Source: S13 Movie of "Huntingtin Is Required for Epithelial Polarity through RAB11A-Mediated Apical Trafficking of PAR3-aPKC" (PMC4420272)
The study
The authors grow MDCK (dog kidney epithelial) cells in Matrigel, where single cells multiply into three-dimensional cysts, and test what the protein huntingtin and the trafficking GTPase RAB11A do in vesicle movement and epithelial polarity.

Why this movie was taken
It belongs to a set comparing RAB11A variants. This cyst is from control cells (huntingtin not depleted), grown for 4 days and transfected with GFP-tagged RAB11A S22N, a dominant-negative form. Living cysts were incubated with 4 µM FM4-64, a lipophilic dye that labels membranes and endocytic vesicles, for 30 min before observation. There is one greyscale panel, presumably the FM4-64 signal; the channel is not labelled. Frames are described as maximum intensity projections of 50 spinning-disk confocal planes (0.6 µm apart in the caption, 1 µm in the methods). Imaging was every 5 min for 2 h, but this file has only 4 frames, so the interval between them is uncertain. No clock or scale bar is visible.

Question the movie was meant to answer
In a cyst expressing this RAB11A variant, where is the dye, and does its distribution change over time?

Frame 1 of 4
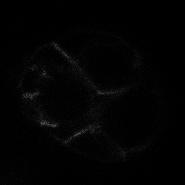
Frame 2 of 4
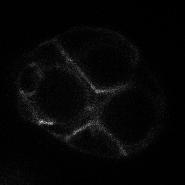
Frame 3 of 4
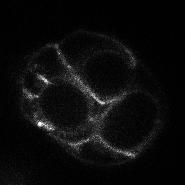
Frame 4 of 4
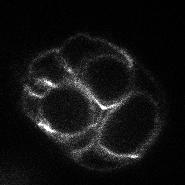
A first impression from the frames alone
Several large smooth compartments replace a single dye-lined lumen, with dye-poor crescents outside some of them. Seen: at least three large rounded dye-poor regions persist, gain weak rims, and do not merge into one central space. The upper region has an equally dark crescent between it and the basal border. Established: RAB11 endosomes help supply apical membrane for a single MDCK lumen, and blocking that route can give multiple lumens. Inference: the regions may be separate lumens or intracellular apical vacuoles, with the crescents as cell bodies. Dye on their rims would then have reached apical membrane despite the dominant-negative RAB11A, by transcytosis or leakage. Nuclei remain possible.

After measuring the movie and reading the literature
Several separate cavities in a RAB11A-blocked kidney cyst
In the one kidney-cell cyst filmed with the disabled RAB11A, three large dark circles are probably several cavities where one is normal, a defect the source paper already shows and counts, but the film cannot tell whether they are shared spaces between cells or giant bubbles inside single cells.

What cannot be tested comes first. This cyst has no DNA, apical or junction marker and no z-stack, and one added test came out against the simplest reading. The observation itself is sound: three of three large, smooth, dye-poor regions persist in four of four frames of one cyst. Rims are 4-7 times brighter than cores, and the regions are roughly 13-19 µm across by an inferred scale. A clear dark crescent lies outside one of the three, the upper one.

The regions are probably cavities. Single-lumen cysts (3 of 3 movies opened) show the same dark core, smooth rim and darker crescents around one central space, and 2 of 2 defective cysts opened show several spaces. In Fig 6E a different, fixed cyst of the same condition has three DNA-free holes about 10 µm across and flattened nuclei outside them, which speaks against nuclei. Fig 6G gives about 25% single-lumen among 66 S22N cysts against about 78% among 59 wild-type ones, and the text cites this movie for the defect. Multiple lumens are therefore in the source paper and of a known kind.

Whether each cavity is shared between cells is open. At the control lumens, lateral borders run outward from the rim: 2, 3 and 5 of them. In S13 none of three regions has a clear border ending on its rim. The upper one lies inside a single cell outline, and central and right have no sharp border between them (read by eye, since the peak count alone does not separate touching from radial borders). Cells above or below the plane could explain this, so I still favour lumens (about 60%), but giant apical vacuoles inside single cells stay at about 30%. Such vacuoles are known lumen precursors in MDCK cells.

The dye claim is only partly supported. Where rims face free cytoplasm they end weak, 0.27 and 0.23 of the brightest borders for upper and right, against 0.90 in the wild-type RAB11A cyst. But the central whole rim ends at 0.84, above that cyst's 0.78. With one cyst per condition this is a description, not an effect of S22N, and transcytosis, leakage and vesicles under the membrane are not separable.

Fig 6I labels the frames 30, 40, 60 and 120 min but shows the cyst at planes differing from the movie, and the frames look like single sections. Separation therefore holds only in the planes shown. A z-stack with DNA and ZO-1 would decide.

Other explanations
1. Giant intracellular apical vacuoles in single cells (about 30%). For: 0 of 3 regions have a clear lateral border on the rim, and the upper one lies inside one cell outline in the plane, with a crescent that could be that cell's nucleus. Against: a lumen shared with cells above or below would look the same; several nuclei surround the holes in Fig 6E.
2. Nuclei (about 5%). For: dark, rounded, enclosed by cell outlines, no border on the rim. Against: 13-19 µm across against about 4-5 by 10 µm for nuclei in Fig 6E, whose holes lack DNA stain; the upper crescent would then need another identity.
3. Lobes of one branched lumen cut by the section (about 5%). For: single planes, and planes shift between movie and figure. Against: bright lateral border between upper and central and between upper and right in frames 1-2; central and right have no such sharp border, so a link between those two is less excluded.
4. Noise, display or compression artefact (under 1%). Against: 4-7 fold rim/core in all 4 frames.

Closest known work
Nearest: PMC4420272 (source, opened), same condition and same cyst; multiple lumens shown and counted.
PMC4736046 (opened, passages): says interfering with apical exocytosis (Rab11a-Rab8-Cdc42 route) gives a multilumen phenotype; its own gene is CLIC4.
PMC3633931 (opened, passages): multilumen MDCK cysts at 4 days after loss of syntaxin 16, which colocalises with Rab11; fixed cysts, different gene. It cites Desclozeaux 2008, whose title says active Rab11 is required for lumen formation; not opened.
PMC13547361 (opened, passages): vacuolar apical compartments, large intracellular apical vacuoles, as lumen precursors in MDCK cells, so rival 1 would be of a known kind; also reports that CRISPR loss of Rab11 did not noticeably perturb lumens.
PMC2975675 was tried and not available.
Left as new: only the unproven possibility that regions in S22N cysts are intracellular, and the weak free rims in one cyst.

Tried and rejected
Watershed segmentation oversegmented the dim frames 1-2. Crescent-to-core brightness: the crescent is the darker in 3 of 3 controls and in S13, but this cannot separate nucleus from cytoplasm. The automatic border-peak count does not tell radial from tangential borders, so the maps were read by eye, which is subjective. As a positive case in a multilumen cyst, borders converge on the small S10 cavity in frame 3; other S10 and S16 cavities were not clear. The rim fit failed for the left S16 region in frame 3 (21% of rays) and S16 rim/core late is only about 2. Free-rim values for S1 frame 4 (1.51), S12 (high background) and the central S13 region are contaminated. GFP inset too small to assign expressing cells. S14 and S15 not seen as movies (limit).

